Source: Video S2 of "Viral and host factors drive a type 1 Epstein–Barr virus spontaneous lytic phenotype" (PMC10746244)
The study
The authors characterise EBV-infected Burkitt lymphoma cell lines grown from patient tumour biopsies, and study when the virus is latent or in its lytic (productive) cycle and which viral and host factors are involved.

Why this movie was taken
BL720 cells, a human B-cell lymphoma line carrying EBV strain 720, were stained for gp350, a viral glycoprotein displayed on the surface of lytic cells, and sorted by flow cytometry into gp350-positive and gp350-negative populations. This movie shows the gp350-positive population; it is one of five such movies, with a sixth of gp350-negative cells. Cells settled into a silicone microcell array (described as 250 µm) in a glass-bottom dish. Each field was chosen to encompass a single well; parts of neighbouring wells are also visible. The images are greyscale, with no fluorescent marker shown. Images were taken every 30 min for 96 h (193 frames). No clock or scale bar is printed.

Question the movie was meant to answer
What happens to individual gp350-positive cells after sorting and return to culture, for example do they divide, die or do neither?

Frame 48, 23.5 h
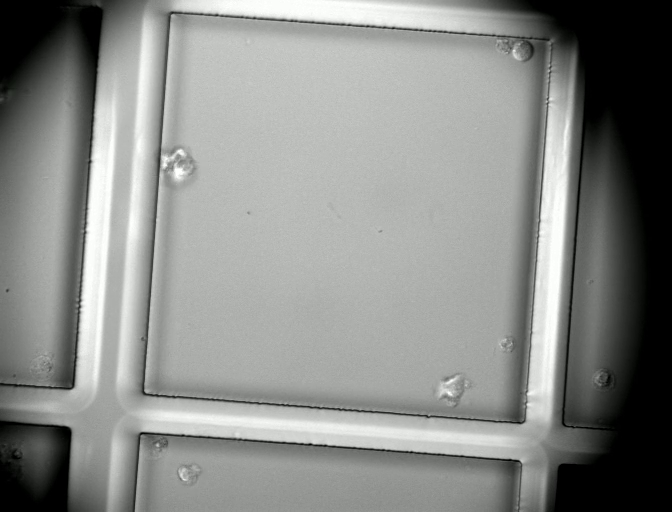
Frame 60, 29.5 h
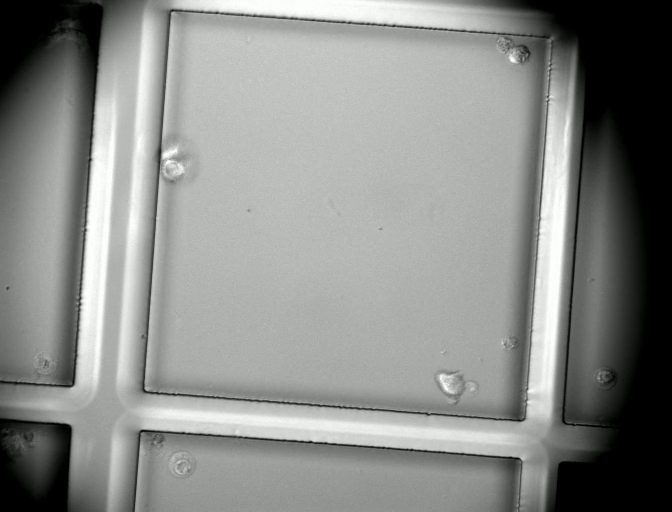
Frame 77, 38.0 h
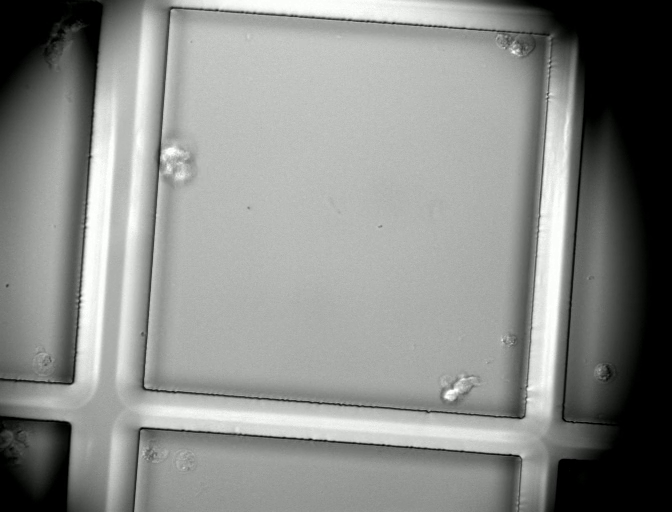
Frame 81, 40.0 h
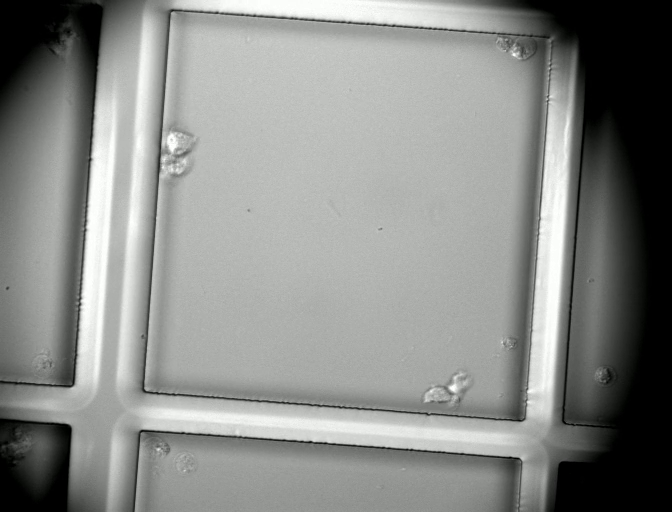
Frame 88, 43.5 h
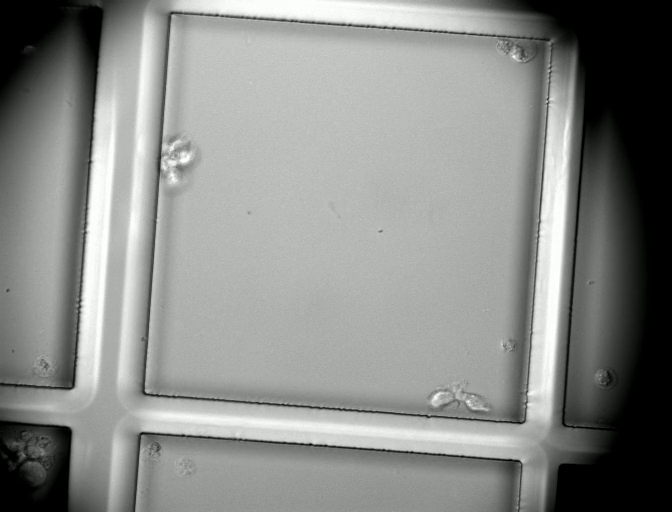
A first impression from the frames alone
A cell sorted as gp350-positive completes mitosis into two viable daughters. Seen: one large cell with attached debris (30.0 h) rounds with a straight central band at 31.0 h (earlier note), is two cells by 31.5 h, and is two smooth equal spheres at 32.5 h; both later crawl. Known: late genes such as gp350 normally follow viral DNA replication, and full lytic replication is expected to arrest and kill the host. Inference: the cell reversed or failed a lytic cycle after late expression, carried gp350 from bound virions, or was mis-sorted. Only one event, and its viral state at mitosis is unknown.

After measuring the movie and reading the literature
A gp350-positive sorted lymphoma cell divides normally
One virus-carrying lymphoma cell, from a population sorted for a late viral protein on the surface, divides into two living daughters at about 31 hours, which is the kind of event the authors filmed, counted and reported.

What cannot be tested comes first: the movie is unlabelled, so it cannot say whether the dividing cell carried gp350 or lytic transcripts when it divided. Only the division itself is seen.

That division is real. In the lower-right part of the central well a polarised, debris-carrying cell rounds up with a straight equatorial bar at frame 63 (31.0 h), is two cells one frame later, and is two near-equal spheres at 32.0-32.5 h; both then extend protrusions and crawl. The profile at frame 63 has a central peak flanked by two troughs, absent at frames 61 and 62. Rim radius falls from 13.0 px to 10.0 and 9.2 px, fitting one cell halving. Frames are not repeated and jitter is 2 px or less. One motile cell can be followed back to about 5 h; earlier identity is ambiguous, though all cells came from the gp350-positive sort. The daughters remain active until about 54-58 h, after which I could not assign them. Other cells in the well became granular without dividing.

Across the four other gp350-positive movies, one (S1) has a resolved one-to-two division, at about 29 h. S5 shows a rise in cell number but no resolved mitosis, and it began with about three cells together. S3 and S4 are unresolved, as is the gp350-negative S6. So my own count is two resolved divisions, in two of five gp350-positive movies including this one.

The first reader's surprise rests on gp350-positive cells being doomed. The source paper reports otherwise for this line: gp350-positive cells divide as often as negative ones (replicates of 60, 60 and 80% of wells against 60%, the latter N=1), a dividing sorted cell is pictured, and original gp350 stain persists in proliferating cells (Fig 4B-D). The Discussion proposes low, non-lethal virus production. This observation is therefore the reported result.

For this particular cell, true gp350 expression with survival is my best reading, about 65%. Against it: BL720 staining is a continuum gated on its shoulder (Fig S2); the well score counts any one division; and gp350 in the sorted positives falls to about 17% by day 7 (Fig 4A), which contaminant outgrowth could also produce. Mis-sorting is about 25%. Bound virions are less likely, given a similar gB-positive fraction, though this is not co-staining. PMC11563402, from the same laboratory, describes abortive and full EBV reactivation states but, in the passages read, no tracked division.

Verdict: observation confirmed; mechanism cannot be told from the movie; already in the source paper; low interest.

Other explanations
(1) Mis-sorted or gate-edge gp350-negative/low cell: about 25%. For: BL720 staining is a shoulder with no separate peak, 13% in the gate (Fig S2); Fig 4A decline; I found no independent post-sort purity figure. Against: original stain persists in proliferating cells (Fig 4D), and well counts are similar in both sorts, though equal counts would also follow if the sort were impure.
(2) Bound virions or shed gp350 on a latent cell: about 8%. For: BL720 releases particles. Against: intracellular gB in 11.4% against gp350 in 13%, the authors' argument; a population match, not co-staining.
(3) Exit or failure of a full lytic cycle after late expression: a sub-case of the main reading, untestable here; the authors favour a non-lethal 'smoldering' state.
(4) Two stuck cells separating, or an image artefact: under 2%. Against: plate, halving and one cell beforehand.

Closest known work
PMC10746244 (source, opened): same movie set, same conclusion. Left as new: nothing beyond the frame-by-frame description of one event.
PMC11563402 (opened as passages): same laboratory; single-cell RNA of induced EBV reactivation with abortive and full states, gp350 as a proxy for late stage; the passages read do not track sorted gp350+ cells through mitosis.
PMC12632546/PMC13029708 and PMC7888302 (not opened; search openings only): abortive EBV lytic states in other systems.

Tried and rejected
Texture segmentation merged cell, debris and wall, and background-subtracted thresholding caught only the lit side of cells; neither area was used, and dark-rim radii replaced them. Full lineage from frame 1 was abandoned. S5 was first counted as a convincing division and is now downgraded to a rise in cell number. A possible clustering of first divisions at 28-35 h was not claimed: only two resolved events.

